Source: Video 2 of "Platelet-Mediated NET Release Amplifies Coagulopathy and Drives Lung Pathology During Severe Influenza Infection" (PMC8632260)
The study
The authors use resonant-scanning confocal intravital microscopy of the lungs of living, anaesthetised, ventilated mice to study platelets, neutrophils and coagulation during severe influenza A virus (IAV) infection.

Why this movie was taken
It is part of the basic description of the infection model, comparing control and infected lung. C57Bl/6 mice; the IAV mouse was imaged 5 days after intranasal infection with 250 PFU of strain A/PR/8/34 (H1N1). Green: platelets (AF647 anti-CD49b). Red: neutrophils (BV421 anti-Ly6G). White/grey: vasculature, labelled differently in the two mice: PE anti-CD31 (endothelium) in the control, FITC-albumin (contrast agent in the circulation) in the IAV mouse. The lung is held still by a suction window. One panel; the file opens on a clip labelled "control" and ends on one labelled "IAV". The printed clocks differ in format and probably belong to separate recordings, so time should not be read across the two clips. Scale bar 50 µm.

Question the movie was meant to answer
How do the number, distribution and behaviour of platelets and neutrophils, and any contact between them, compare in control and IAV-infected lung?

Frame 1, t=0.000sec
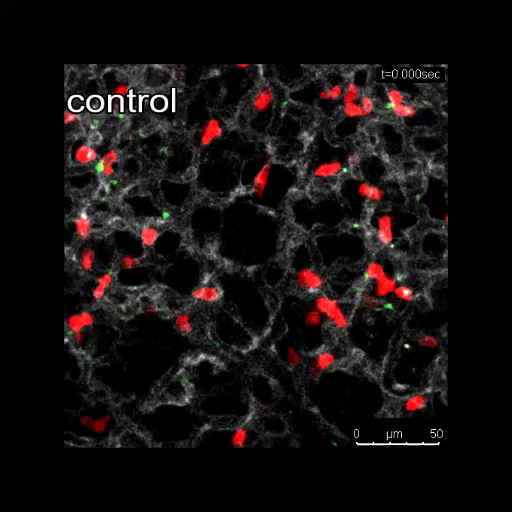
The system is the gas-exchange surface of a living mouse lung, where blood passes through a dense capillary mesh wrapped around air-filled alveoli. In this uninfected control, anti-CD31 outlines the endothelium as a lacy network. Most of the dark gaps are probably alveoli, but because CD31 marks vessel walls rather than plasma, some may be vessel lumens. One large wall-bounded space near the pleural field's edge, holding a neutrophil and a platelet, could be a small arteriole or venule.

Lung capillaries are often narrower than a neutrophil, so neutrophils must deform and pause to pass. This is known to create a marginated pool even in health. The few dozen Ly6G-positive neutrophils here fit that: most are single, rounded or elongated, and scattered along the capillary mesh, with a few in pairs or short chains. Some may also reflect the surgery and suction window.

CD49b-positive platelets appear as sparse specks, mostly single, with no large aggregates. A few touch neutrophils, but one frame cannot separate binding from chance passage, or arrested cells from flowing ones.

The experiment asks whether influenza, which injures epithelium and activates endothelium, changes the number, arrest and contact of these cells. The present state looks like a baseline: an open alveolar lattice, resident neutrophils and few platelets.

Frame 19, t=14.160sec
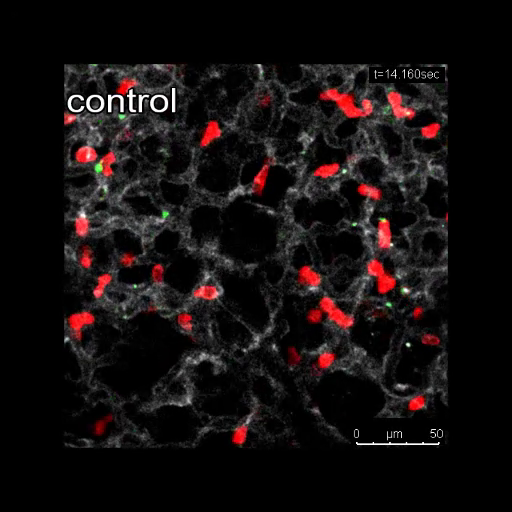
The healthy capillary bed is holding most of its neutrophils in place and releasing a few, which fits a marginated pool in slow exchange with the blood. Most cells keep their position for 14 s; some dim between about 4 and 11 s and recover as the tissue plane shifts, so they have not left. One left of centre leaves its site after about 2 s, narrows, and is held again some 23 µm along by 5 s. Neutrophils crossing lung capillaries are reported to average about 1.5 µm/s [PMC7683517], so this slip is a burst, probably blood pressure pushing the cell through a tight segment. Another, on the right, lets go at about 13 s, leaving a platelet-sized spot at its site, and a second later is about 15 µm away, heading for the large wall-bounded space. A further neutrophil arrives at upper right by 12 s.

Platelets behave in two ways: some vanish within about 2 s, as in flow, while several stay put throughout, one against a neutrophil in the upper left. Such contact therefore occurs without infection, but no aggregate grows.

The neutrophil and platelet in the large wall-bounded space barely move, which weakens my reading of a freely flowing vessel unless both adhere to its wall.

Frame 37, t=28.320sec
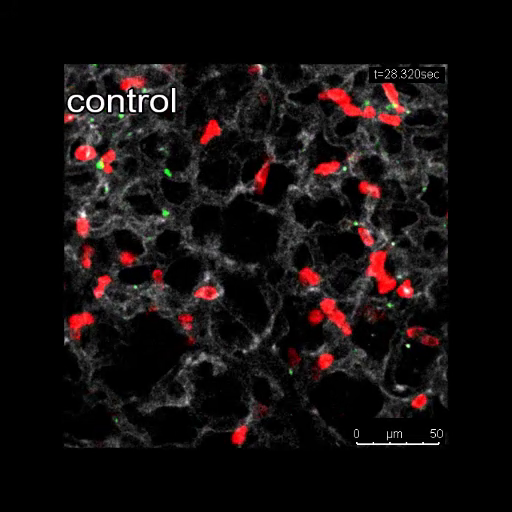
The healthy capillary bed keeps moving neutrophils in steps, and it refills a holding site that had just been vacated. The neutrophil released near 13 s settles by 15 s beside the one inside the large wall-bounded space, about 24 µm from where it let go, and stays; that favours a vessel with both cells held at its wall, though an adjoining capillary remains possible. At 19–21 s what is probably a single new neutrophil runs down the right side at roughly 30 µm/s and stops at the vacated site, still marked by the platelet-sized spot. Either the vessel is tight there or its wall, or the platelet, is sticky.

Nearby, a neutrophil that had crept slowly slips about 15 µm and joins the pair below it by 20 s. Another, new at 21 s, covers about 14 µm in 1 s, rests about 3 s across a stationary platelet, then turns toward the pair and leaves that platelet behind, so this contact is probably chance passage.

At upper right, the neutrophil that arrived by 12 s reaches the existing group by 15 s and from about 25 s slides against it and lengthens, with platelets touching or between the cells. As it does so, a cell already held there stretches away. A tight segment may be queuing cells, though weak adhesion is possible. No large platelet aggregate forms.

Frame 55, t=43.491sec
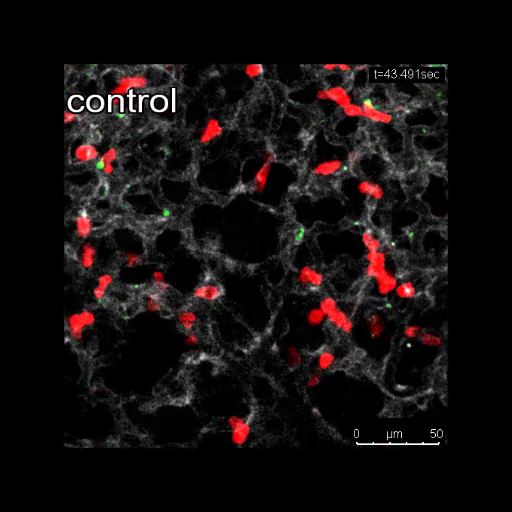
The healthy capillary bed is still trading a few neutrophils while holding most of its pool, and the close groups behave more like short queues than fixed clusters. At upper right, the neutrophil held there since the start stretches upward and slides out of its place by about 31 s, while the newcomer stays and joins the others end to end. One cell leaving as another takes a place favours cells held in series in a narrow segment, though weak adhesion is not excluded. Another neutrophil, beside the large wall-bounded space, also leaves within 3 s.

On the right, the neutrophil above the pair creeps about 4 µm and touches it by about 40 s, much slower than the earlier slips; it may be crawling or being squeezed along. At the bottom, a neutrophil rests briefly against a held one near 31 s, then one is there again from 39 s. The dimming near 35 s repeats one seen near 5 and 20 s, so it is a rhythmic shift of the tissue plane rather than cells leaving.

A CD49b spot sits on the newcomer's tip from about 32 to 40 s and another near the middle of the chain from 36 s, so platelets can stay there for seconds; the upper-left platelet also keeps to its neutrophil. A small platelet cluster, new at 43 s, cannot yet be called adherent.

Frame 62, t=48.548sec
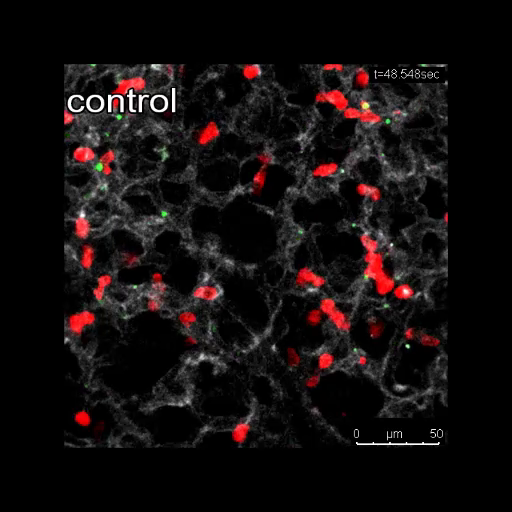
The healthy capillary bed does not retain the small platelet cluster seen at 43 s. It shrinks by about 46.5 s, is down to two specks a second later, and leaves one by 48.5 s. The platelets were therefore probably slowed together in a narrow segment or loosely attached, not building a stable thrombus, though some could have left the focal plane.

Neutrophils keep exchanging: the visitor resting on the bottom cell is gone within about a second, while others appear at upper right by 46.5 s and at lower left by 48.5 s. Such abrupt arrivals fit delivery by blood flow, against a pool that otherwise holds its places.

In the upper-right chain, the end neutrophil shortens by roughly 5 µm, showing that held cells still deform. A platelet overlapping it persists throughout while another lingers near its tip, so this contact now outlasts simple passage; adhesion or shared trapping could explain it. The upper-left platelet also stays beside its neutrophil.

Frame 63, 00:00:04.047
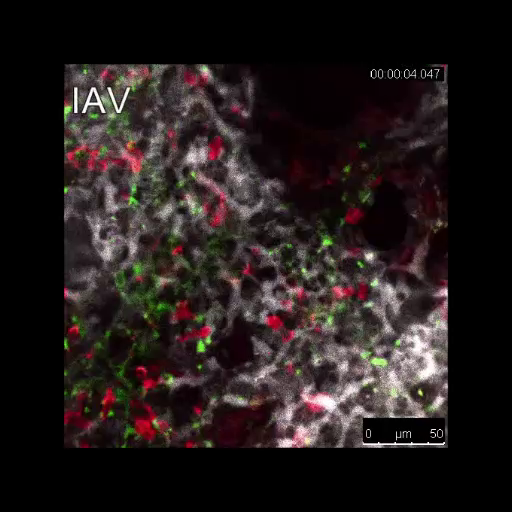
The lung is now a different mouse, five days into influenza, and its capillary bed carries far more platelet signal than the control. CD49b-positive specks and irregular patches lie across most of the perfused tissue, thickest toward the lower left, where the control had scattered single platelets. Inflamed endothelium, known to capture platelets, could explain this, but one frame cannot show arrest. The largest body, about 10 µm long at lower right, may be an aggregate, or an NK cell, which also carries CD49b.

Neutrophils are not obviously more numerous; many look ragged or clumped, and several abut platelets. With platelets this dense, some overlap is expected by chance.

Fewer clear alveolar openings remain, which fits inflamed, partly collapsed or filled airspaces. However, albumin fills plasma whereas CD31 marked walls, so the grey patterns are not directly comparable. Dense albumin at lower right could be engorged capillaries or leak; its weakness at lower left, despite many cells, suggests poor perfusion or uneven depth.

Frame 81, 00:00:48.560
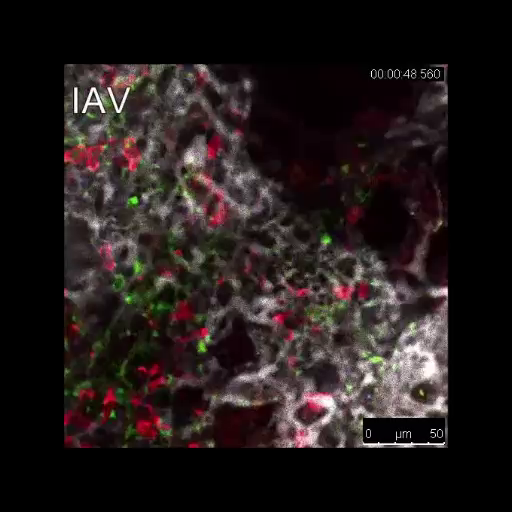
The infected capillary bed is holding much of its platelet load, whereas the control's small cluster broke up within about 5 s. Toward the lower left, many CD49b patches and neighbouring neutrophils keep roughly their places for 44 s, which fits arrest in poorly perfused tissue. The 10 µm CD49b body at lower right also stays; a smaller one sits against it at 32 s and is mostly gone by about 37 s, so capture there is not always lasting. NK cells stain more faintly than platelets with this marker in mouse liver [PMC3176312], so this bright body is more likely an aggregate; a dimmer ring-shaped CD49b signal at left looks more like a whole cell's membrane.

Flow continues nearby: in the albumin-rich area, platelets and the dark, cell-sized gaps in the plasma lie differently in every view, and a streak over 20 µm long at 12 s is gone by 14 s. Blood cells moving through a wide vessel explain this better than leaked plasma.

Most neutrophils are retained, some reshaping. One new at left by 32 s stays, so arrivals continue. Long-lasting platelet–neutrophil contacts, as below the centre-left, suggest adhesion or shared trapping.

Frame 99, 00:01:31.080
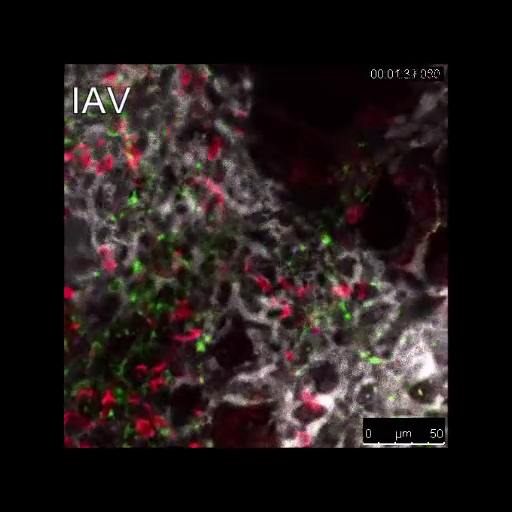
The infected capillary bed keeps catching new platelets and neutrophils while holding older deposits. Below the paired neutrophils on the right, a compact CD49b body flickers into view at about 1:05, holds from 1:15, becomes a roughly 10 µm string by 1:25 and persists at 1:31. Sequential capture by activated endothelium or by platelets already there would fit; one CD49b-positive cell stretching, or a slight focus change, could look similar. Platelet signal beside that pair, bright at 54 s, fades after about 1:08, so contact there is less lasting.

A neutrophil enters below the upper-left group at about 53 s, advances some 20 µm in 2 s along an albumin-filled capillary, and by 57 s a rounded neutrophil sits at the group's edge and stays. The group therefore probably stopped this cell. Others arrive at the top by 1:01 and at the left edge by 1:25, and remain.

The larger CD49b body at lower right still holds. Next to it, the albumin-rich area briefly shows parallel streaks at 1:27 and a neutrophil passing at 1:29, so it is a flowing vessel, and arrest and flow still coexist.

Held neutrophils also deform: one flattens into a band nearly 20 µm long while touching a persistent platelet patch, and the cell at the bright vessel rim extends a lobe.

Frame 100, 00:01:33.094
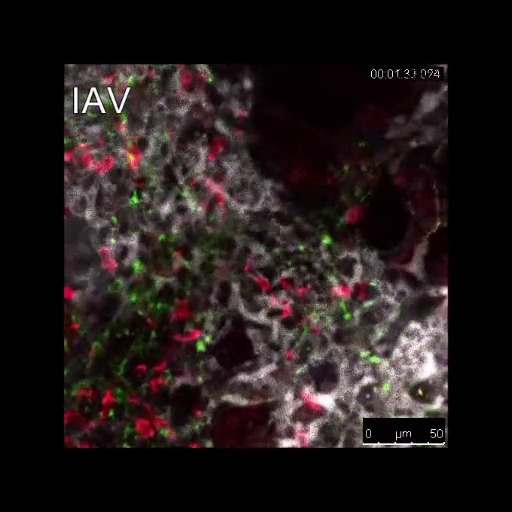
The infected capillary bed keeps its adherent load over these 2 s while platelets continue to move past it. The CD49b string below the paired neutrophils holds its place and shape, as do most patches and neutrophils toward the lower left, so this material is held rather than drifting with the blood. In the albumin-rich vessel at lower right, by contrast, specks change place and the dark gaps left by blood cells are rearranged, which fits continuing flow.

The large CD49b body beside that vessel stays. Its thin end is about 3 µm shorter, but the tip has varied by as much between recent views, so this need not be a platelet detaching. A compact spot about 5 µm across is now bright nearby; it may have moved some 7 µm from a fainter spot, and whether it will stick cannot be told.

The neutrophil at the bright vessel rim looks slimmer but stays, consistent with a held cell reshaping, though a small focus shift could contribute. Long-lasting platelet–neutrophil contacts persist, still explicable by adhesion or shared trapping.

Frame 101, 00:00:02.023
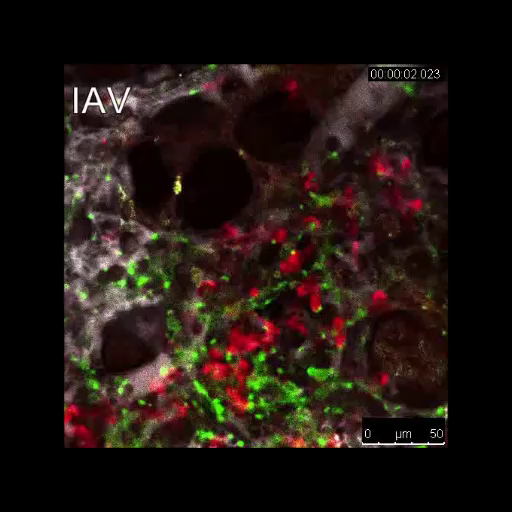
The infected lung is now seen in another field on a restarted clock, so the difference from 1:33 shows uneven injury, not two seconds of progression. Platelet signal is far denser here than in the control or the first infected field, with CD49b covering about 3% of the view against 0.2% in the control. Neutrophils are redistributed more than multiplied: they pack into a group about 50 µm across in the lower centre, although Ly6G over the whole view is only moderately above the control. CD49b signal beside them merges into a patch over 30 µm wide, with rods and strands 20–30 µm long. Those lengths far exceed a single platelet, so platelets have probably aggregated or lined narrow vessels, although NK cells could supply some of the signal.

Albumin is weak through the crowded centre but fills tissue to the left and a roughly 20 µm-wide vessel at upper right. Plugged capillaries could exclude plasma, but depth or consolidation could also dim it. Many platelets abut neutrophils; with both so dense, much overlap is expected by chance, and only time can show which contacts hold. Large dark airspaces remain above, so the lesion is patchy.

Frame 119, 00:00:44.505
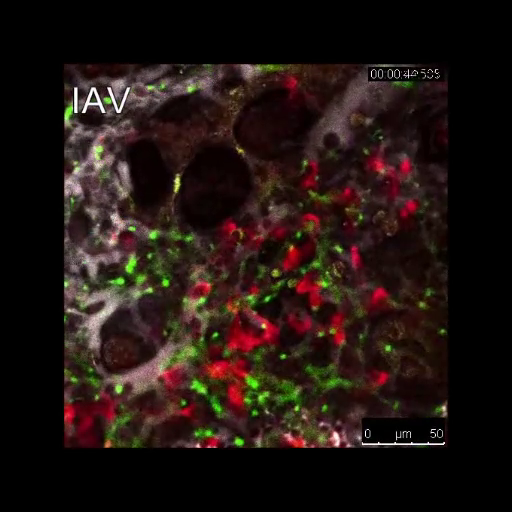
The densely infiltrated part of the infected lung is holding its cells rather than letting them pass. The packed neutrophils keep their places for 42 s with only small shape changes, and the CD49b spots near the left alveolus and the strand running between neutrophils also stay. Many platelet–neutrophil contacts now outlast brief passage, though shared trapping still competes with adhesion.

The platelet patch and rods dim and fragment abruptly between 4 and 6 s, when alveolar outlines also change, and then largely keep their new form. A plane shift explains this better than clot breakdown, and my earlier lengths depended partly on the plane. A bright mixed-channel point on the septum right of the large alveolus also comes and goes about every 12 s, so the plane keeps cycling slightly.

In the albumin-filled capillaries at left, by contrast, many platelets change position from view to view, so flow persists beside the arrested zone. A cell-sized gap in albumin there gains weak Ly6G signal by 44 s, perhaps a neutrophil entering the plane.

The granular body about 20 µm wide inside the left alveolus is probably an autofluorescent alveolar macrophage. Small round bodies among the neutrophils share its mixed, granular signal, so they too are probably autofluorescent rather than platelets on neutrophils.

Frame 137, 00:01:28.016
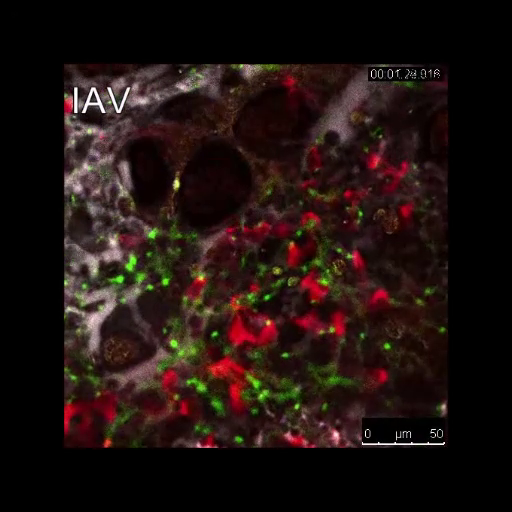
The densely infiltrated infected tissue still retains its cells, but held neutrophils keep remodelling and some CD49b-positive material moves in steps. One neutrophil between the left alveolus and the packed group elongates and reorients by about 55 s. A platelet-sized CD49b spot lies on its side from then, moves about 6 µm to its upper tip by 1:15, and is still there at 1:28. Travelling with the cell surface favours adhesion over chance overlap, although shared trapping in a narrow vessel remains possible.

In the albumin-filled vessel below that alveolus, a compact CD49b body advances about 12 µm, rests from about 55 s to 1:09, then covers some 27 µm by 1:15. It rests again, shifts about 8 µm by 1:23, and stops beside older CD49b patches. Repeated brief tethering or slow flow could explain this; its constant size and orderly path make a single body likely, though different bodies at successive positions could look similar.

Most neutrophils and CD49b patches keep their places. Albumin becomes clearer in a band beside the reshaping neutrophil by 55 s, through reopened flow or a plane shift. The alveolar body's sharper granules support the macrophage reading.

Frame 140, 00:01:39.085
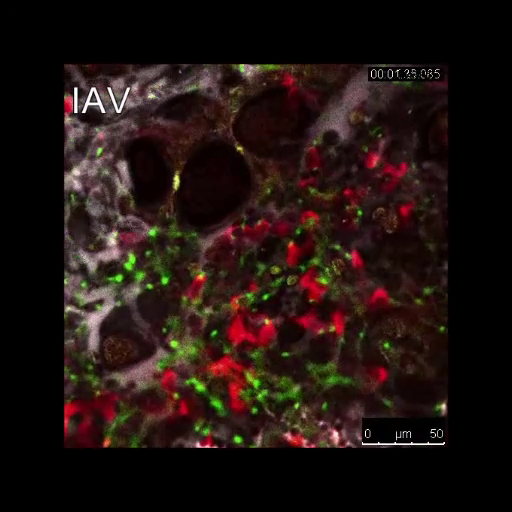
The infected tissue now shows fast platelet transit right beside arrested cells. Around the weakly Ly6G-positive cell at the edge of the left platelet patch, albumin brightens into an arc in a single view at about 1:33, with several CD49b spots in and beside it. By the next view, 2 s later, the spots are gone and the arc has dimmed, while the Ly6G-positive cell and the neighbouring CD49b deposits stay. A brief pulse of plasma and platelets squeezing past a partial obstruction would explain this, so contact here need not mean capture, though a breathing-related plane shift could contribute.

The packed neutrophils and most platelet patches otherwise hold their places. The compact CD49b body that had moved along the vessel below the left alveolus is still stopped beside the older patches, now for about 12 s, which fits capture or lodging there. The reshaping neutrophil keeps its CD49b spot at the upper tip, extending that contact to about 40 s and favouring adhesion.

Between the open alveoli, the mixed-channel body stays, and the second point along the septum reappears as it has about every 12 s before. This is autofluorescence passing through focus, not platelets newly lodging.

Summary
The lung's capillary mesh carries blood past the alveoli and slows neutrophils, which must deform to pass. In the control (0–48.5 s), most neutrophils kept their places as a marginated pool, while a few slipped 14–24 µm between holding sites within 1–3 s, probably pushed by blood pressure. One site vacated near 13 s was refilled at 21 s, and at upper right one held cell slid away as a newcomer took a place in the chain. Platelets were sparse. Some stayed beside neutrophils, but a small cluster at 43 s dispersed by 48.5 s.

Five days into influenza, the first field (0:04–1:33) held many CD49b patches. A compact body held from 1:15 became a roughly 10 µm string by 1:25, and a fast-moving neutrophil was probably stopped at an existing group at 57 s. Platelets meanwhile still flowed through a wide albumin-filled vessel nearby. In the second field (clock restarted, 0:02–1:35), neutrophils packed together beside merged CD49b patches and rods, and both were largely retained. One compact CD49b body moved in steps and stopped beside older patches from 1:23. Inflamed, activated endothelium and obstructed capillaries would explain this mixture of arrest and flow, but neither was measured directly.

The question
The movie answers partly. Platelet signal is clearly greater and more clustered in infected lung: CD49b covers about 0.2% of the control view, 0.6% of the first infected field and 2% of the second, and much of it persists. Neutrophils are not obviously more numerous in the first infected field and only moderately more in the second, where they are locally packed, so the change is patchy. Platelet–neutrophil contacts occur in both lungs. Their number rises, from about 4 per view to 15 and 25, but the share of CD49b objects touching a neutrophil stays near 30% in all three fields, so the rise mostly follows platelet abundance. Some contacts last tens of seconds; crowding, shared trapping and adhesion are not separated. One mouse per condition, different vascular labels and display settings, rhythmic plane shifts, autofluorescent bodies and CD49b on NK cells limit counting. Coagulation is not labelled, so aggregates cannot be called fibrin-containing thrombi.

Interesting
1. In the first infected field, the lower-left region has about a third of the field's mean albumin signal and dense CD49b patches. Plugging might exclude plasma, or depth and consolidation might dim it. The second field shows no such relation across the view, despite weak albumin in its crowded centre. Confidence is low for a general rule and for the cause. Z-stacks with a fresh tracer bolus, before and after platelet or neutrophil depletion, would test it.

2. In the second infected field, a neutrophil carries a CD49b spot on its side from about 55 s and at its tip from 1:15 to 1:35. Platelets might bind a specialised pole, as described for crawling neutrophils in other inflamed vessels. Confidence is low because this is one cell. Faster 3D imaging with P-selectin or PSGL-1 blockade would test it.

3. Some CD49b signal looks cell-sized, including a ring near the left of the first infected field (0:48), and similar rings appear in infected lungs in the study's other movies, so NK cells may contribute to the apparent platelet load. In mouse liver they stain more faintly than platelets [PMC3176312], so the brightest bodies are more likely platelets. Confidence is moderate for the ring and low elsewhere. Co-labelling with CD41 or GPIbβ and NK1.1 would separate them.

